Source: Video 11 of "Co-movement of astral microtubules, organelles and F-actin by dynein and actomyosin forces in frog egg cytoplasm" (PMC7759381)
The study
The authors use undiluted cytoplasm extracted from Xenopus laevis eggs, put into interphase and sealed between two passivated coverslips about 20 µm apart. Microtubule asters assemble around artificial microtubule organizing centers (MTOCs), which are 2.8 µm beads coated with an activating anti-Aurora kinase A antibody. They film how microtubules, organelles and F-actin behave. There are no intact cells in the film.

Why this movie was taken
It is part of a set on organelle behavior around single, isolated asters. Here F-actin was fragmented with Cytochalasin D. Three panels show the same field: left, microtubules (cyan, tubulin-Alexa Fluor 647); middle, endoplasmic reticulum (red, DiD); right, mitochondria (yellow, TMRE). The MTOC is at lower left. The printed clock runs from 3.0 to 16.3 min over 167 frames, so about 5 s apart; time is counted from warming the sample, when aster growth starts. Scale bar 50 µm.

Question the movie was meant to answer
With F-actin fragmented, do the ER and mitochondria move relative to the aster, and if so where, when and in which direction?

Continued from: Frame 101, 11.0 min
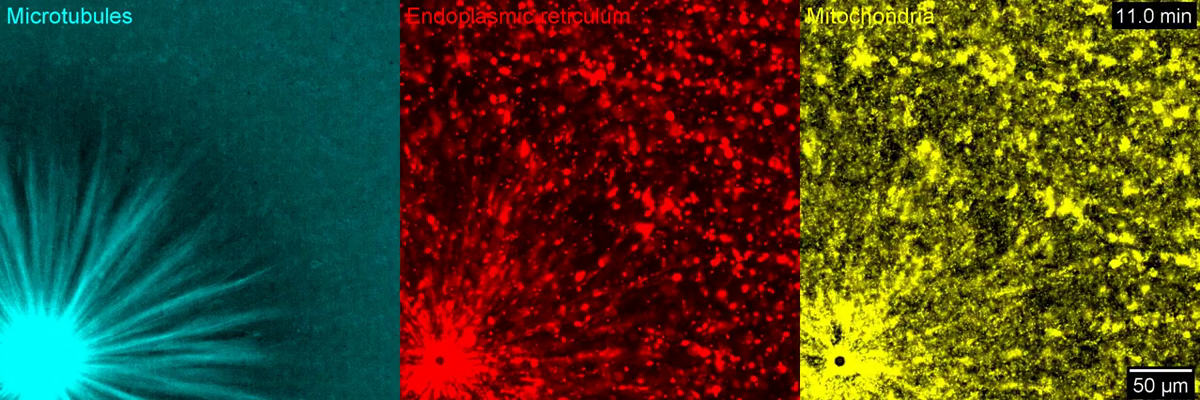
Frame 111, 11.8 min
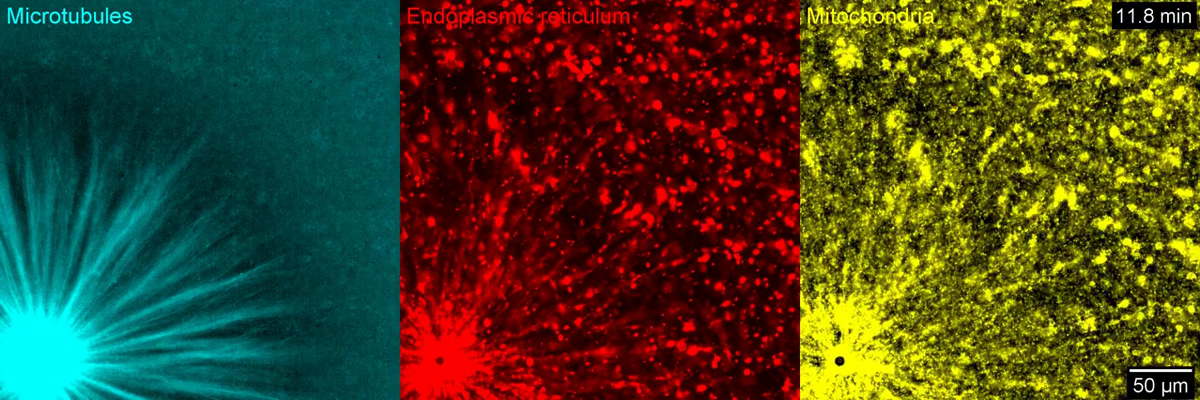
The aster's engagement front has moved out to about 220–235 µm, and where it meets organelles it pulls clumps apart. The forked mitochondrial clump that slid past at 11.0 min now splits: its near lobe moves inward gradually by roughly 15 µm in 0.8 min (about 20 µm/min), with ER overlapping it, while its outer lobe slides sideways and away by a similar amount. Motors, probably dynein, seem to have captured one side while flow carries the other, which fits the loss of F-actin linkage.

At a similar distance, loose mitochondria line up into a straight strand about 40 µm long, pointing at the MTOC. Ray tips now reach about there, having advanced roughly 15 µm, so alignment along microtubules is likely.

Above the MTOC, near 200 µm, an ER clump is drawn out into a radial strand about 30 µm long, its inner end leading while its body still moves more sideways than inward. Around 270 µm, mitochondria still drift sideways and away. The band thinned of both organelles has moved out to about 215 µm, and the central accumulations keep growing, ER by nearly 20%.

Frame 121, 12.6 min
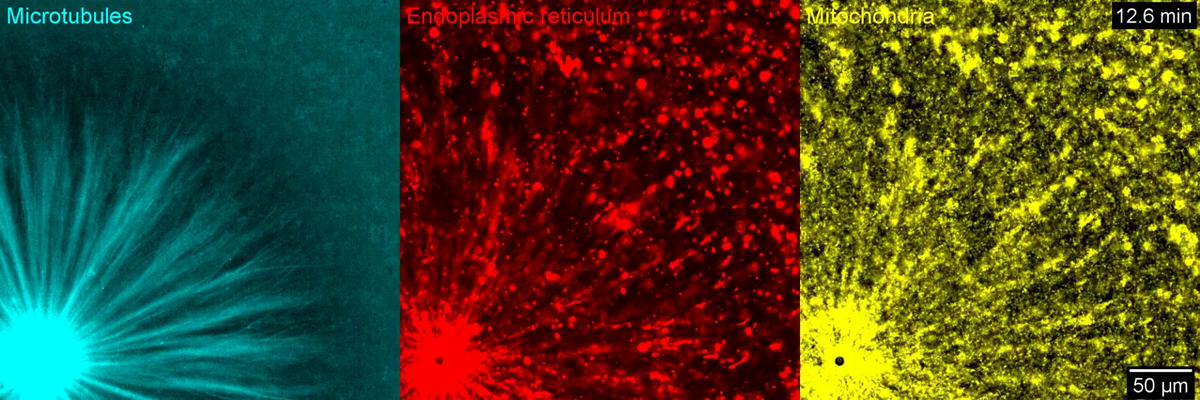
The aster's pull is now strong enough to stack ER together as it is drawn in. About 200–230 µm from the MTOC, an outer ER clump moves inward by roughly 20–25 µm in 0.8 min (close to 30 µm/min), while the ER just ahead of it advances only about 10 µm. The two merge, with smaller ER pieces trailing behind in a line along the rays. A burst at the edge followed by slowing farther in would produce this pile-up, as dynein works against drag that differs from place to place, with no intact F-actin gel to hold spacing.

Mitochondria at this front, including the lobes that split at 11.8 min, are now stretched into strands about 50 µm long that point at the MTOC. Capture has caught up above the MTOC as well: ER and mitochondrial clumps near 220–240 µm elongate along the rays and move about 10–20 µm inward.

Ray tips advance roughly 15 µm. About 280 µm out, beyond them, an ER clump still slides some 20 µm sideways and slightly away, so flow persists outside the aster. The central accumulations continue to enlarge, ER by more than a quarter.

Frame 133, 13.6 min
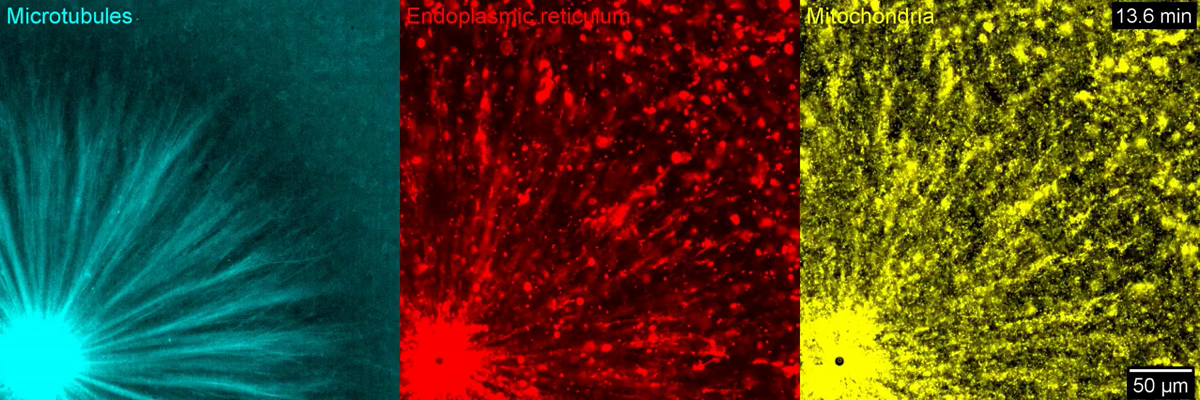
The aster's capture zone has expanded to roughly 260-280 µm. The forked ER clump, near where ER was still sliding sideways at 12.6 min, now moves inward by about 25 µm in 1 min, opening into two limbs that stretch toward the MTOC. Overlapping mitochondria also lengthen radially. A round ER clump at about 280 µm barely moves at first, then speeds up and covers about 25 µm inward, as expected if dynein engages it partway through the interval. Both begin at or slightly beyond the bright rays, so sparse, dim microtubules probably reach farther than they appear to. Between them, another ER clump slides only about 10 µm sideways, so capture remains patchy.

Farther in, the merged ER clump has nearly stalled, while the pieces behind it close in and join into a continuous radial strand. Greater drag or sticking to a coverslip could slow it. Unequal speeds still argue against one coherent gel. Rays lengthen by almost 20 µm, and the central ER cluster grows by about a tenth, more slowly than before.

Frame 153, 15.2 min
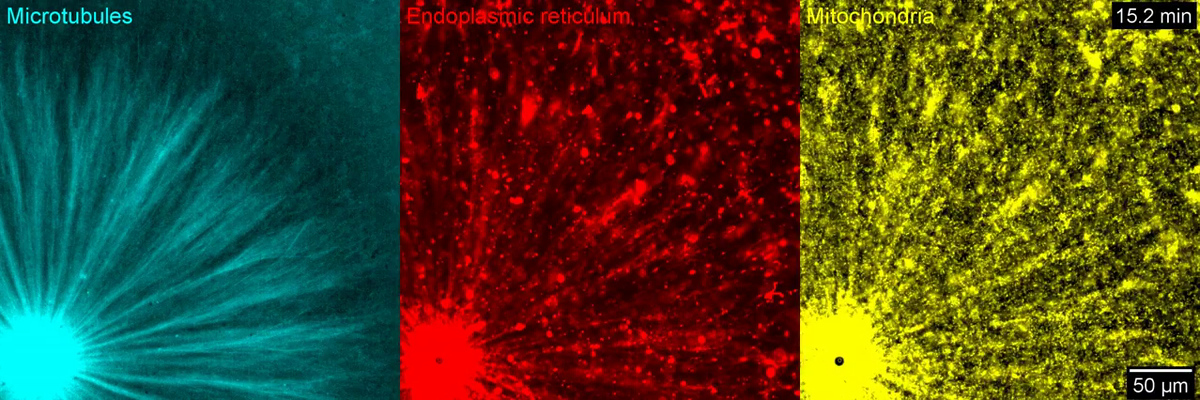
The aster is still gathering ER from its outer region and joining separate pieces into radial strands. The round ER clump that sped up before 13.6 min, now about 255 µm from the MTOC, moves inward by nearly 40 µm in 1.6 min, fastest at first, and docks onto the stalled ER ahead. Together they form a continuous strand pointing at the centre. The forked ER clump also moves inward by about 20–25 µm, slowing as it goes, and its limbs close into one compact body, perhaps because its rear catches up with a front under more drag. Dynein pulling against unequal resistance fits both.

The mitochondrial strand alongside hardly advances and shortens from its outer end, again unlike a coherent gel. Capture may now reach about 300 µm, where mitochondrial clumps seem to elongate and shift inward, though crowding makes their identity uncertain. One near 320 µm first drifts slightly away, then slides sideways with an inward component.

Rays lengthen by roughly 20–30 µm. The central ER cluster looks slightly fuller, consistent with continuing delivery.

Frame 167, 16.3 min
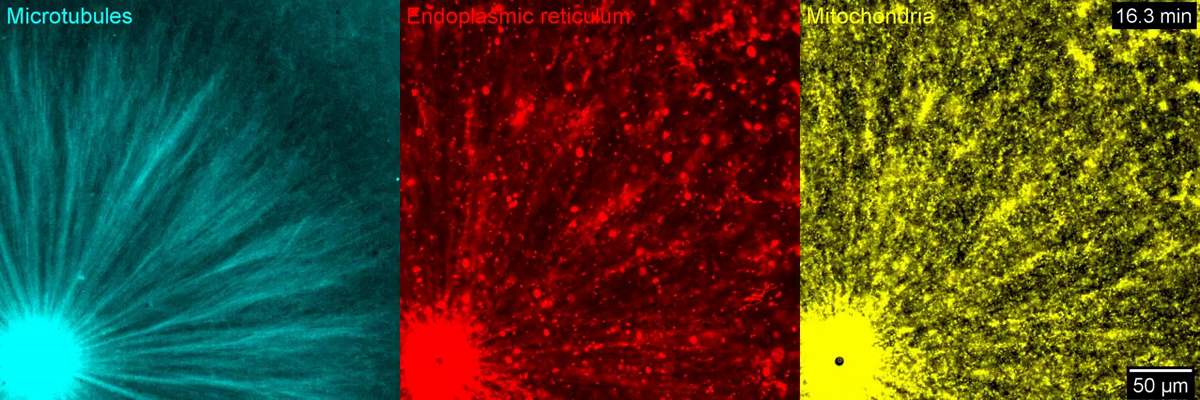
The aster is still pulling at its outer edge, while ER gathered earlier is being spread out rather than carried onward. The forked ER clump, about 220 µm from the MTOC, moves inward by only several micrometres and frays. The ER strand formed by docking also barely advances and loses its compact outline. Fine radial strands between them suggest that motors are teasing membrane off stalled clumps, though a focus shift or dye fading could contribute.

A mitochondrial clump about 270 µm out stretches along the rays and then loosens with little net movement. Near 325 µm, one clump moves roughly 15 µm, mostly inward, and disperses, while its neighbour slides about 9 µm sideways. Capture therefore probably reaches this distance, but patchily. Rays advance modestly and the central halos change little.

Overall, with F-actin fragmented, ER and mitochondria move inward roughly as microtubules reach them, at unequal speeds. This fits dynein pulling on poorly connected organelles, although this film does not test dynein itself.

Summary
Microtubules nucleated at the bead grow outward through cell-free egg cytoplasm at about 20 µm/min, the usual aster speed in this extract (PMC5207775), and organelles they reach are drawn back toward the centre. At 3.0–3.6 min, ER and mitochondria drifted together at about 30 µm/min in bulk flow, while those within about 70 µm of the aster hardly moved. ER beside the MTOC became radial by 4.5 min. From about 5 min, ER and mitochondria near the ray tips moved inward while those just outside did not. This boundary then travelled outward with the rays, from about 75–85 µm at 5–6 min to 140–150 µm at 8.3 and 300 µm or more by 15 min. Organelles moved fastest there, typically about 10 µm/min and up to 20–30 for single clumps, then slowed to 3–6 µm/min farther in. A band thinned of both organelles moved out with the front, and both central accumulations grew steadily until about 15 min. Clumps split, stretched, merged and stalled independently. Dynein is the likely motor, working on organelles poorly linked without intact F-actin.

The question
Yes: ER and mitochondria move relative to the aster, toward the MTOC, in a burst as its edge reaches them. The front was near 150 µm at 8.3–9.5 min, 200 µm at 11.0, 220–235 µm at 11.8 and 260–280 µm at 13.6. Both organelles move at similar times and speeds. Background flow, and ER and tubulin images renewed only every 19 s, blur exact onsets. One aster under one condition cannot assign the cause, but the companion film (Video 8) can help: in it, with Cytochalasin D both organelles near the MTOC rose from about 1.7 to 2.7 times the far level, adding p150-CC1 abolished the rise, and with intact F-actin ER rose only to about 1.4 times and mitochondria not at all. This supports dynein pulling and F-actin restraint.

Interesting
1. Some clumps turned inward at or slightly beyond the bright rays (10.4–11.0 and 13.6 min). Sparse microtubules may suffice for capture, or neighbouring organelles may transmit pull. Moderate confidence. Test: image single microtubules or EB1 comets alongside organelles.

2. ER and mitochondria were often captured as overlapping clumps (9.5, 11.0 min), despite fragmented F-actin. Direct contacts, residual actin or entanglement could link them. The shared motion is fairly secure, its cause uncertain; channel bleed-through needs excluding. Test: single-dye controls, stronger actin depolymerization, and disruption of ER–mitochondria tethers.

3. Organelles slowed after the burst: the forked ER clump fell from about 25 µm/min near 13 min to a few µm/min by 15–16 min. Crowding, coverslip adhesion, fewer active motors or opposing kinesin could limit transport. High confidence in the slowing, low in any cause. Test: z-resolved tracking in thicker chambers, with kinesin-1 inhibition.

